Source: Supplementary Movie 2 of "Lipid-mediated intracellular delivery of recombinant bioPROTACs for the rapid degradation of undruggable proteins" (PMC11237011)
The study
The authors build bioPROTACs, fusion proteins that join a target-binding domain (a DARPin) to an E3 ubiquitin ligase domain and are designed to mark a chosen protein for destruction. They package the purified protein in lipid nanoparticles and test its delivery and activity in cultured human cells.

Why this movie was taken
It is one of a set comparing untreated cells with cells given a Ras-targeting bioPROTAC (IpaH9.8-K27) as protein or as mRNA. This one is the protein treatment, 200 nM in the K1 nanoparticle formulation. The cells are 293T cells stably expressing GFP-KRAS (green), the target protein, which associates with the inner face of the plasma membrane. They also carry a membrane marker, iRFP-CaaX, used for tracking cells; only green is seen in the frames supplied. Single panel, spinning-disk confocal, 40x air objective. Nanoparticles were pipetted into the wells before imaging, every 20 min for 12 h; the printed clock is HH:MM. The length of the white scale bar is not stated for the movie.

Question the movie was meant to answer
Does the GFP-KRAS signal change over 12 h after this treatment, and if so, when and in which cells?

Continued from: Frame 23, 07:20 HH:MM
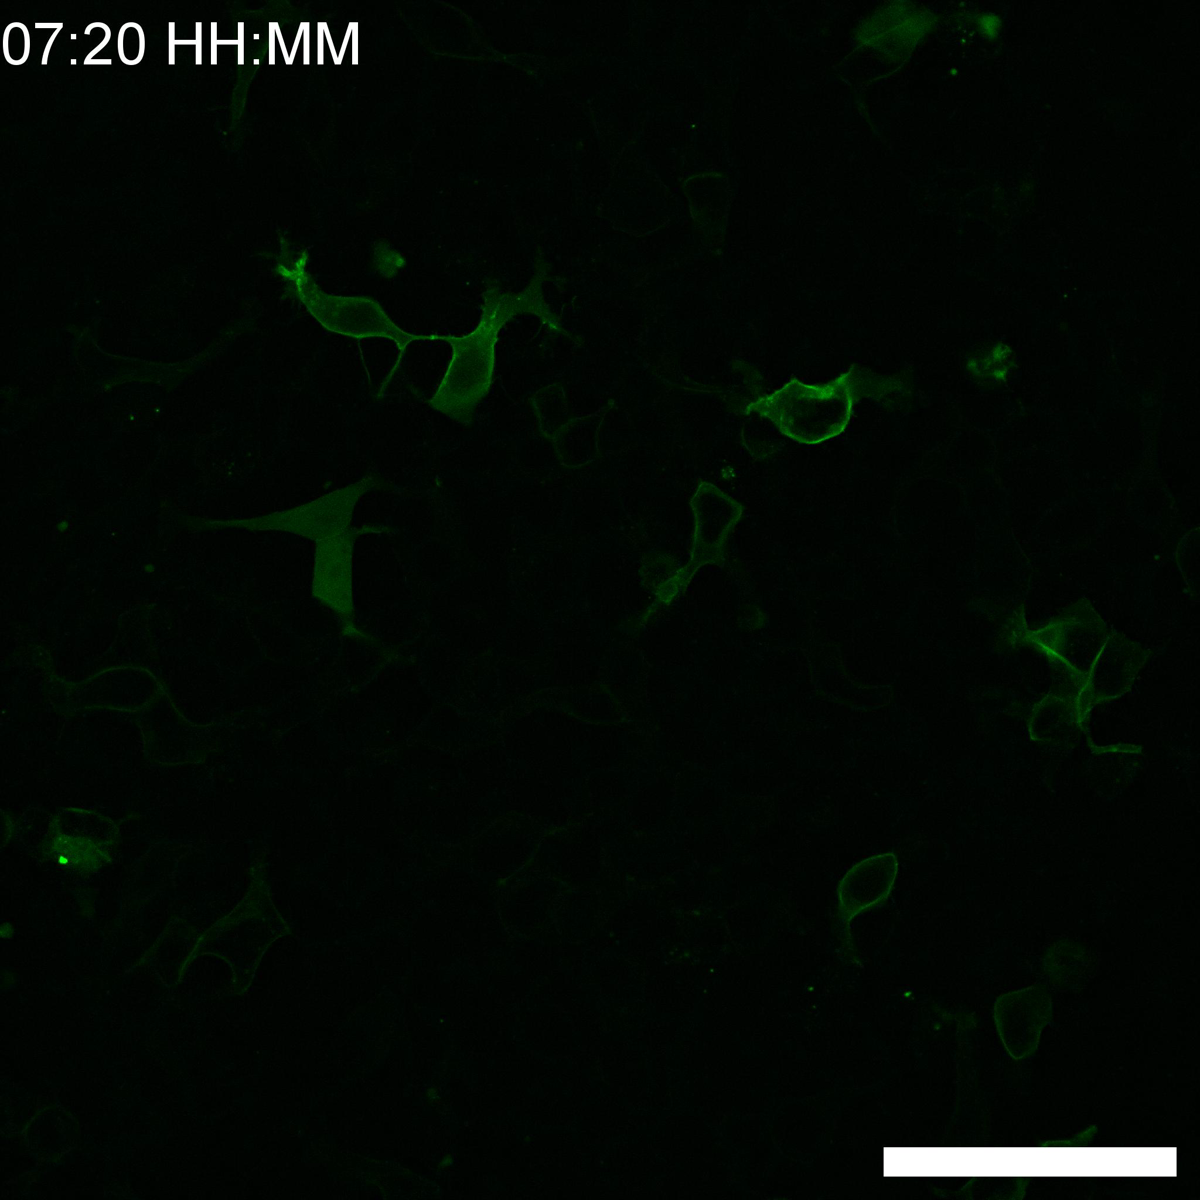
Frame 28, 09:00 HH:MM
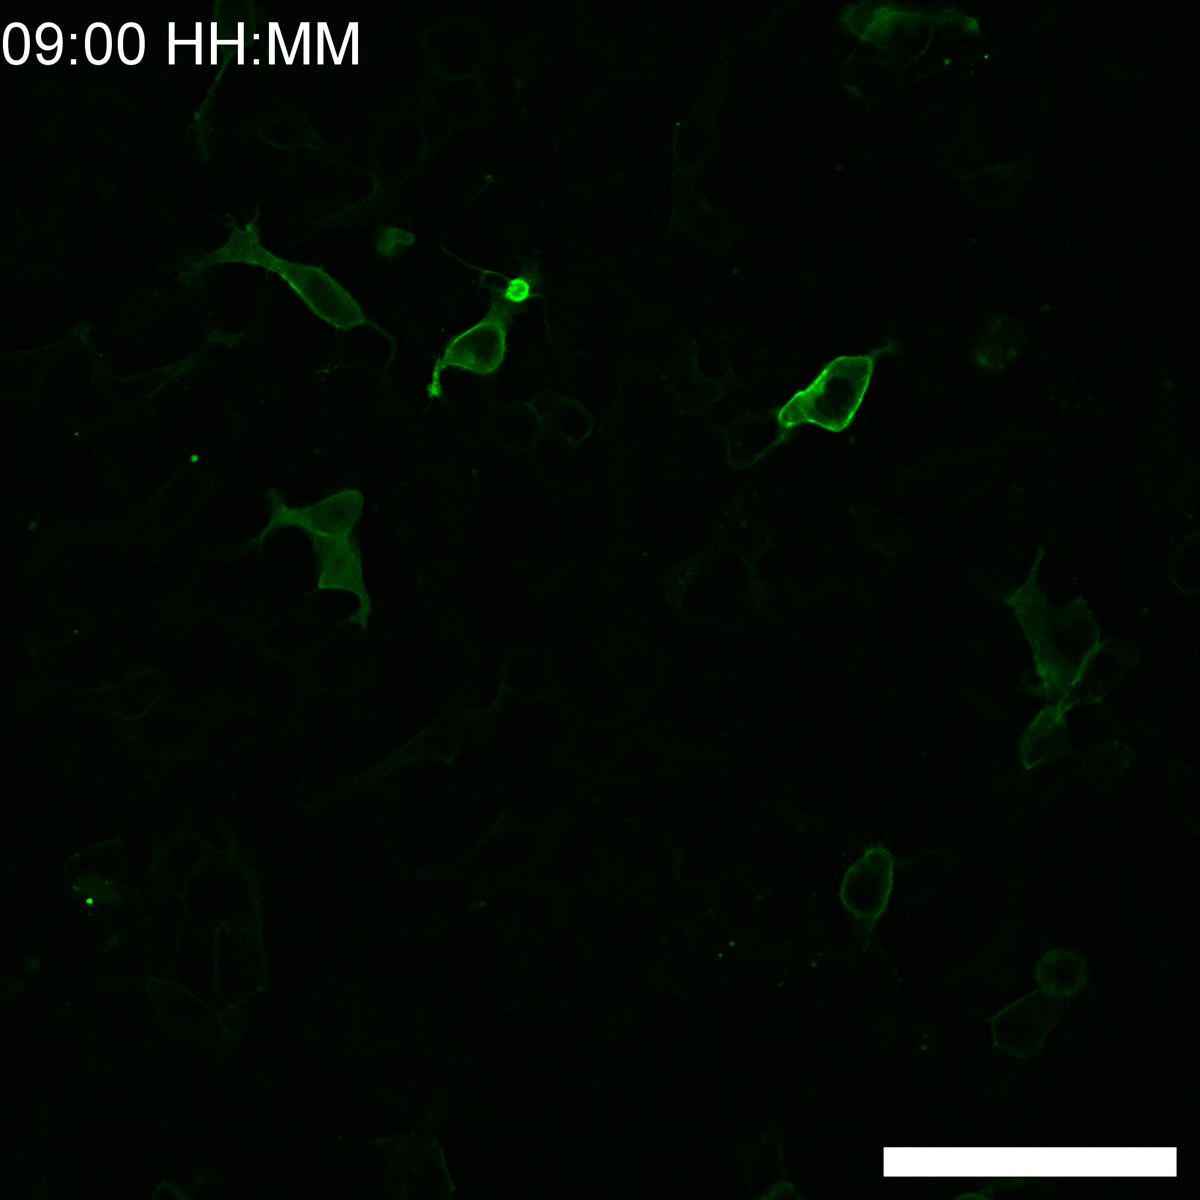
The cells as a whole have reached a low GFP-KRAS level, with loss continuing only in some survivors. The central triangular cell, whose rim had outlasted its neighbours', fades from 08:00 and is barely outlined by 09:00, so resistance there was delay rather than escape. The cell to its upper right goes the other way: its total signal rises by about a third from 07:20 to 09:00 even as its ruffles smooth out, so folding alone cannot explain it. Supply there probably exceeds degradation, though contraction may bring more membrane into focus. Slightly clearer faint outlines across the top and at lower left could be early recovery as ligase runs down, but focus could produce them too.

The late daughters lose their connecting strand by 08:00. One crawls away and dims; the other draws in its broad front, which condenses by 08:40 into a small, intense ring, probably folded membrane or a bleb rather than new KRAS.

The two left-centre cells retract processes and stop brightening, and a thin border now appears between them. This qualifies the free-GFP reading: some membrane KRAS may remain, although overlapping edges could also explain it.

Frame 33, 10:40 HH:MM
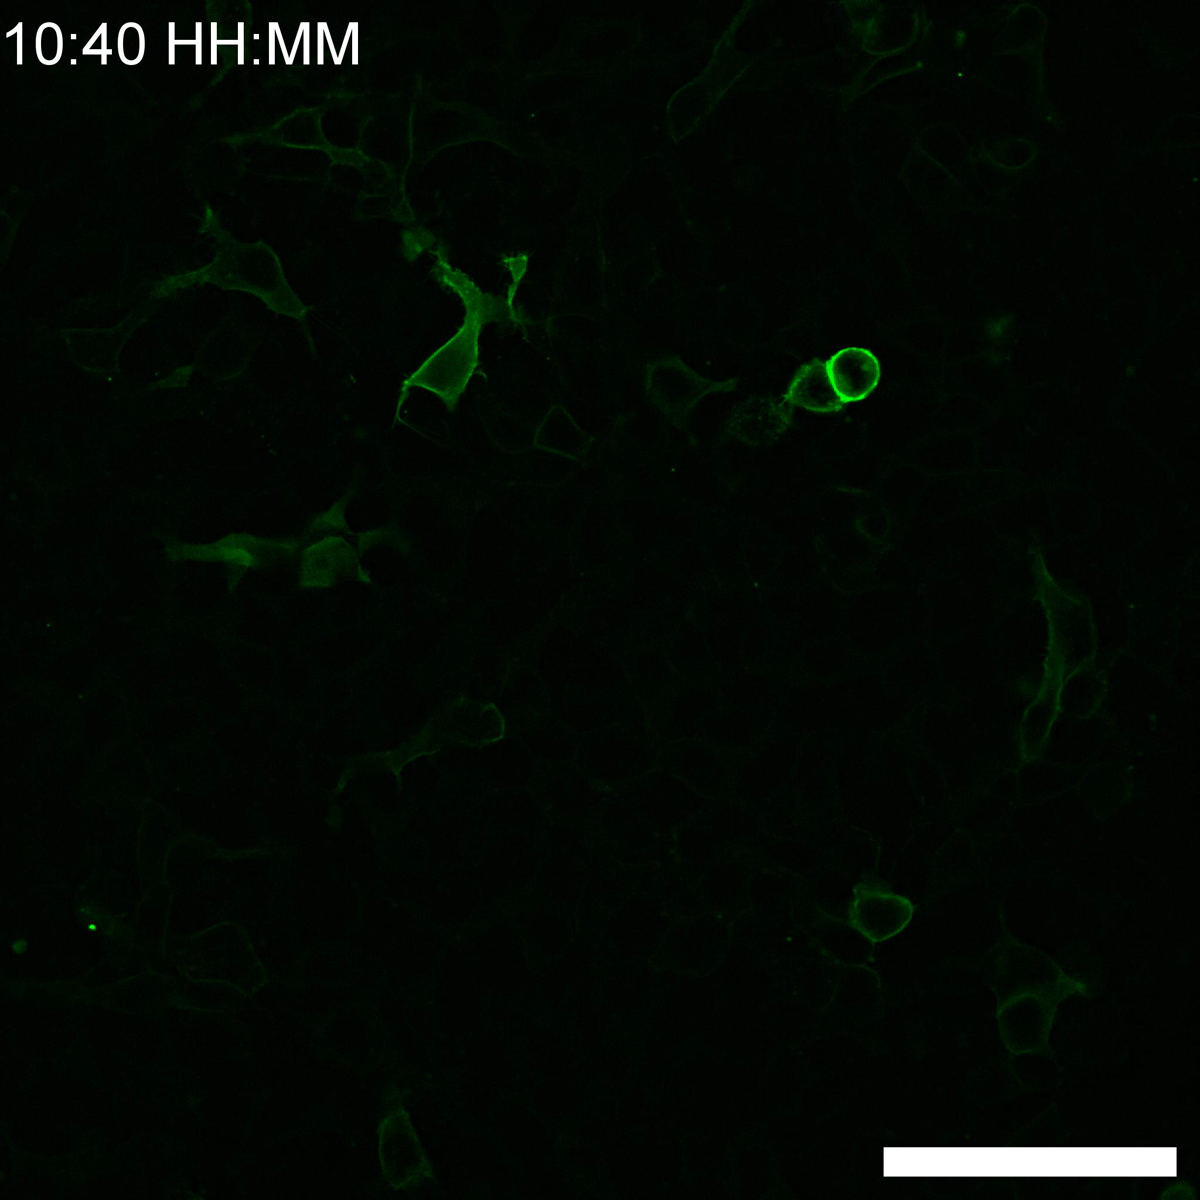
The cells may now be making GFP-KRAS slightly faster than they destroy it, though the level stays far below the start. Faint membranes become clearer over successive frames in a branching group at upper left, an elongated lower-central cell and one at the bottom. This steady, scattered gain strengthens the case for early recovery as ligase runs down, but focus and cell movement could contribute. Other cells, including the pair at the right, show no such gain.

The strong survivor at upper centre-right rounds into a complete KRAS-lined ring by 09:40 and becomes two adjoining cells by 10:20, so it has evidently divided. Having kept much of its KRAS, it cannot show whether depletion slows cycling. Its daughters' unequal rims may reflect different heights or spreading.

The late daughter's small intense ring opens by 09:40 into ruffled, branching protrusions, supporting folded membrane rather than new KRAS. The left-centre pair moves and reshapes but stays evenly filled, still favouring free GFP.

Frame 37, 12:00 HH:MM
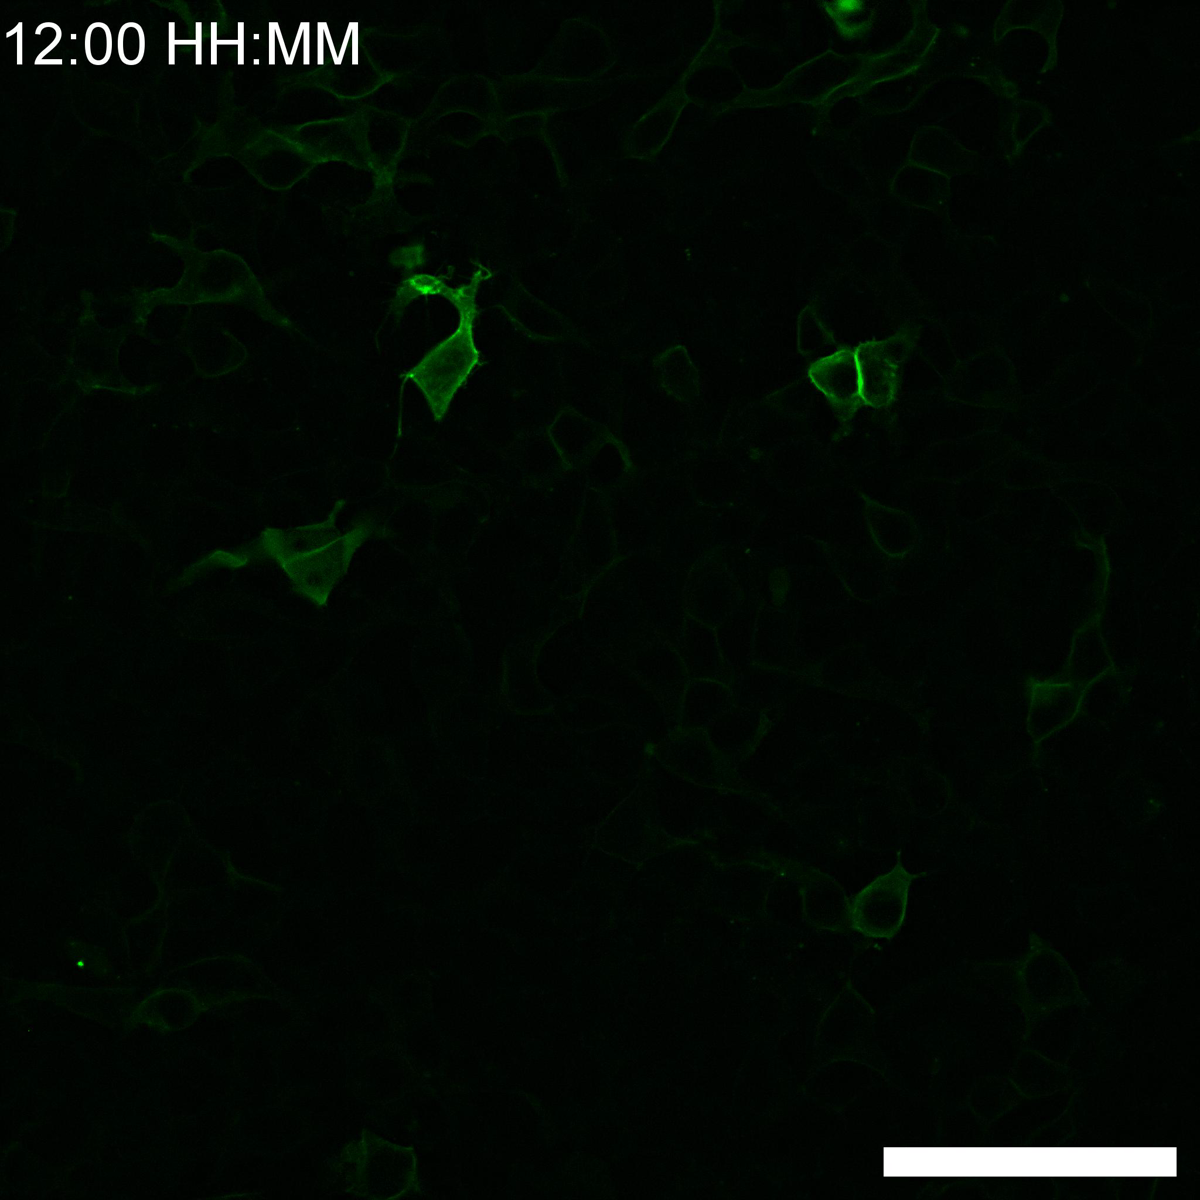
The cells are probably rebuilding a small plasma-membrane pool of GFP-KRAS as ligase activity runs down, though they end far below their starting level. Faint borders become more numerous from 11:20, joining into outlines across the top of the sheet, where border contrast is now about twice that at 09:00, and reappearing around central cells that had been nearly invisible. Untreated cells gain only slightly over the same hours, so general growth does not explain this. Focus could add to it, but a uniform shift is unlikely because other cells dim meanwhile, including the lower-right pair. The elongated lower-central cell does not sustain its recovery: it fades by 11:20 and is then lost.

The recently divided survivor's rounded daughter flattens against its sister by 11:20, and the pair's total signal falls by about a third from 10:40 to 12:00, through renewed loss or through spreading out of the focal plane. Their intense shared junction is two KRAS-lined membranes side by side, so its brightness need not mean new synthesis. A dim neighbour rounds into a ring by 11:40 and loosens by 12:00 without visible division. The left-centre pair now shows a distinct border within its even fill, so some membrane KRAS probably accompanies free GFP.

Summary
These 293T cells hold GFP-KRAS at the plasma membrane, at a level set by synthesis against turnover. The nanoparticles should deliver ready-made IpaH9.8-K27 to the cytosol, where its DARPin binds Ras and its ligase marks KRAS for the proteasome; this movie shows only the KRAS signal, not those steps. For the first 40 min the honeycomb of KRAS-lined borders holds. Loss is detectable by 01:00, plain by 01:20 and half complete shortly after 02:00. By 03:00 about two thirds of the signal and most of the network are gone, and strong expressers follow by about 04:00 to 07:20. Loss is uneven: some rims outlast neighbours for hours, probably through larger KRAS pools, faster synthesis or less delivered ligase. From about 09:00 to 12:00 faint borders reappear, especially across the top of the sheet, as if synthesis were overtaking a declining ligase, though the level stays far below the start. Cells meanwhile round up, divide and crawl, so the early loss is not simply general cell death.

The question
Yes, GFP-KRAS falls strongly: by about 16% at 01:00, 27% at 01:20, half at 02:00 to 02:20 and roughly 90% by its floor at about 06:20 to 08:20, with slight, probable recovery by 12:00. It affects most cells, modest expressers first to become undetectable; a few, including the strong survivor at upper centre-right and the evenly filled left-centre pair, stay visible. Frames 00:00, 01:00, 02:20, 07:20 and 12:00 show this. In the set's movie that keeps its signal, presumably the untreated cells, KRAS dips only about 6% in the first hour and ends about 17% above its start, so bleaching does not explain the fall. In the other, presumably the mRNA treatment, half-loss comes about 40 to 60 min later and the signal keeps falling without recovery, as expected if mRNA must first be translated and then renews the ligase that delivered protein cannot. Attributing loss to ligase-driven degradation still needs a ligase-dead control and the iRFP-CaaX channel.

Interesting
1. Specks outlast the rim in some cells, around 02:40 to 05:40. Vesicular KRAS may be less accessible to ligase, or GFP may linger in lysosomes. Moderate confidence in the order, low in the identity. Test with endosome and lysosome markers, and with proteasome or lysosome inhibitors.

2. The left-centre pair, visible as rimless haze by about 03:00 to 04:00, brightens about threefold by 07:20 while neighbours fade, then levels off, with a border visible inside it by 12:00. They may accumulate free GFP lacking Ras, or KRAS that is unlipidated or untouched by ligase; spreading into focus could add. Moderate confidence that the signal is largely cytosolic and nuclear, low on why. Sort such cells and immunoblot for GFP and KRAS.

3. The upper centre-right survivor brightens by about a third from 07:20 to 09:00 and divides by 10:20; its daughters stay bright but lose about a third of their signal by 12:00. Persistence might reflect high synthesis or low uptake, and might be inherited. Low confidence from one lineage. Track many lineages with labelled cargo, then re-dose; blocking synthesis should also abolish the late recovery if it is new KRAS.

